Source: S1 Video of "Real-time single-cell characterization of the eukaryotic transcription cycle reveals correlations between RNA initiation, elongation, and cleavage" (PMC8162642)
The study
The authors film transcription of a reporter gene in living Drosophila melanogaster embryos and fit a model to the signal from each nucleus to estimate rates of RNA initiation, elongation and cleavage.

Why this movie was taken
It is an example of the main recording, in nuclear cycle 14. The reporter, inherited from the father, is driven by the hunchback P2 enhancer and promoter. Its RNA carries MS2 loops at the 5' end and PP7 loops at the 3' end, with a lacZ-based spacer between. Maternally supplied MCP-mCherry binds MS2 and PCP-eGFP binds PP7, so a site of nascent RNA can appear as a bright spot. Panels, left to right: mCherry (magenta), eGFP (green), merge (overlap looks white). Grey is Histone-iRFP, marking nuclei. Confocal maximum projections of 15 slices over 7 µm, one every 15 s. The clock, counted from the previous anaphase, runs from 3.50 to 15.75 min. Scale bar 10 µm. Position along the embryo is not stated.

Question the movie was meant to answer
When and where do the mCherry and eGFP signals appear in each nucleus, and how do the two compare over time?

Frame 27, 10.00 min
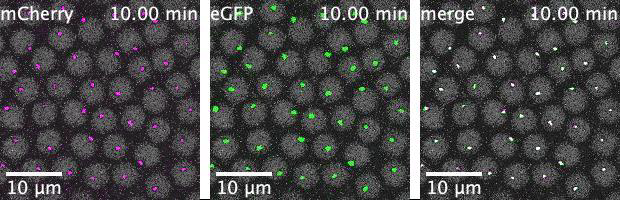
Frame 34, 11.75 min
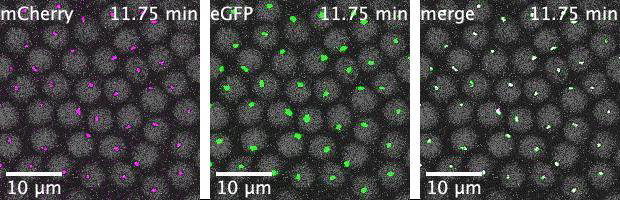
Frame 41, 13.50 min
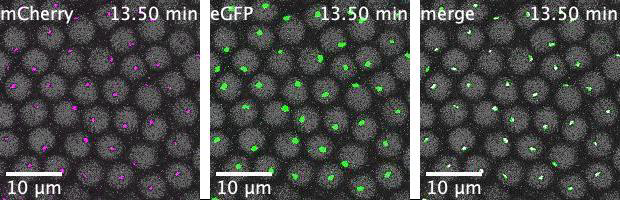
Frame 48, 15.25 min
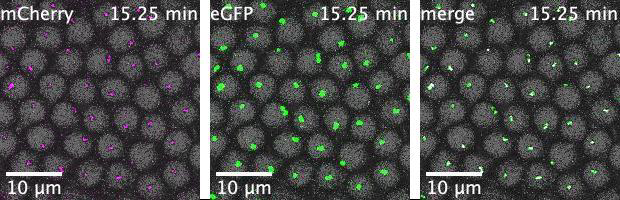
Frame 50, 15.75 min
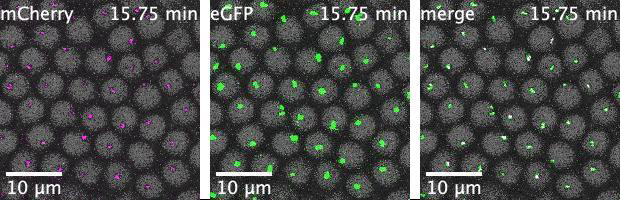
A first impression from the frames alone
PCP persists for minutes at a locus with no visible MCP, although both loop sets should sit on the same RNA. Seen: this locus has no clear MCP from about 11.25 min, yet keeps a PCP spot that shrinks from about 13 min and is still faintly present at 15.75 min. From the construct: MS2 is 5' of PP7, so any intact attached RNA that binds PCP should also bind MCP. Running off after initiation stops can make MCP fall before PCP, but should not leave PCP alone for over four minutes. This corrects my notes 5 and 8 and summary item 3, which called the pattern expected. Inference: MCP is probably below detection through bleaching, a weaker channel or a limited MCP pool. Less likely but more interesting, the 5' part of some RNAs may be cut or degraded while the 3' part stays at the gene, or MCP binding may be lost on older RNAs.

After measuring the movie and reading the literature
One gene shows green without visible red
At 1 of 29 followed gene sites in one fly embryo, the green tag on the RNA's far end stays visible for about four minutes after the red tag on its near end has faded to background; weak red detection is the simplest explanation, because a control RNA carrying both tags side by side also often shows green alone, but the cause was not tested.

The tests that would decide the cause could not be run: raw 3D mCherry scaled to the interlaced control, and two-end RNA FISH. What follows rests on projected, contrast-stretched 8-bit movies.

If an RNA carries MS2 loops at its front and PP7 loops at its tail, any intact RNA that binds PCP should also bind MCP. The first reader saw one locus break this rule. I tracked 29 sites in one embryo, and 1 of 29 does so lastingly. Both signals were there early, MCP already unusually weak: the displayed mCherry to eGFP ratio was 0.25 at frames 20-31, lowest of all 29. At frames 32-50 the ratio is 0.02-0.03, while eGFP is plain and weakens from about 13 min. Averaged frames show no significant mCherry, though the same test finds it earlier at this locus. Against a true zero, 6 of 19 late frames exceed the null's 95th percentile, so very faint MCP may remain. The other 28 tracks keep mCherry in at least 90% of late frames; low-ratio moments elsewhere are brief, 15 measurements, mostly after frame 44.

The useful comparison is the interlaced reporter, whose loops alternate on one stretch of RNA, so 5' cutting or run-off cannot leave PCP alone. There 390 of 592 green detections lack visible mCherry, and mCherry at matched eGFP brightness falls with time. The paper's scatter also has interlaced points with almost no mCherry at moderate eGFP. The match is only qualitative: S2's mCherry black level is harsher, its long green-only runs (9-13 frames, 9 of 30 listed tracks) are all in dim spots, and none is as long as the focal one.

MCP below detection is therefore the best-supported reading, about 75%. Its parts are not separated. The authors report no bleaching and suggest uneven coat-protein availability. Run-off, their answer to a reviewer about this very movie, explains why MCP falls first but cannot push the count ratio below one.

One measurement goes against plain dimness: in other tracks 0 of 63 measurements at comparable displayed eGFP lacked mCherry. Something particular to this locus, such as low MCP loading or a position near the stack edge, seems needed; that is inference. Cut RNA is not excluded, but one locus gives it little support.

I score it low: a one-locus, display-level effect, probably a limit of the red channel, with the relevant scatter already plotted by the authors.

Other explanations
1. Locus near the edge of the 7-um stack, mCherry lost first by chromatic offset. For: would hit one locus. Against: PCP stays clear for minutes. Not testable in projections. About 10%.

2. Run-off alone. For: PP7 lies 4.3 kb downstream, MCP falls first; the authors' answer to a reviewer. Against: a toy run (1.8 kb/min, 3.1 min cleavage; gene set to 5.6 kb, paper 6.6 kb) gives an MS2:PP7 count ratio that falls to 1, never below. Contributes; as sole cause about 5%.

3. 5' RNA lost or cut while the 3' part stays. For: mean MCP indistinguishable from zero over 19 frames with clear PCP; 0 of 63 comparable-brightness measurements lacked MCP. Against: 1 of 29 loci; control shows green-only spots; possible faint MCP in 6 of 19 frames; no RNA measured. About 4%.

4. Field-corner or illumination fault. Five tracked neighbours within 60 px have M 23-54, ratio 0.25-0.51. Under 2%.

5. Green object that is not the reporter. Both signals were there in frames 18-31. Under 1%.

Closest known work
Nearest, opened: PMC8162642 (source). Same construct and movie; reports MS2 decline before PP7, weak noisy mCherry, near-zero mCherry at interlaced points and possible MCP limitation. Left over: one locus with lasting PCP-only display, which the paper does not analyse in the passages read.

PMC9311490 (opened): MS2 and PP7 in Drosophila NC14, but on separate alleles, fluorophores swapped; no 5'/3' ratio.

PMC10807504 (opened): review; searched terms for decay fragments gave no match.

PMC13197786 (abstract opening only): paired MS2/PP7 sites in one mRNA, not a 5'/3' test.

From memory only, not found in checks: two-ended MS2/PP7 decay reporters and MS2-bound decay fragments in yeast.

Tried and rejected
- Null positions and frame-averaged stacks as a detection floor: stacks find no significant late MCP, single frames hint at some.
- More lasting PCP-only loci: none; 15 brief low-ratio measurements elsewhere.
- Merge panel as independent MCP readout: rejected for leakage.
- Field-corner loss: rejected by neighbours.
- Brightness alone: not sufficient, 0 of 63.
- Run-off alone: toy calculation.
- First script failed on an import.

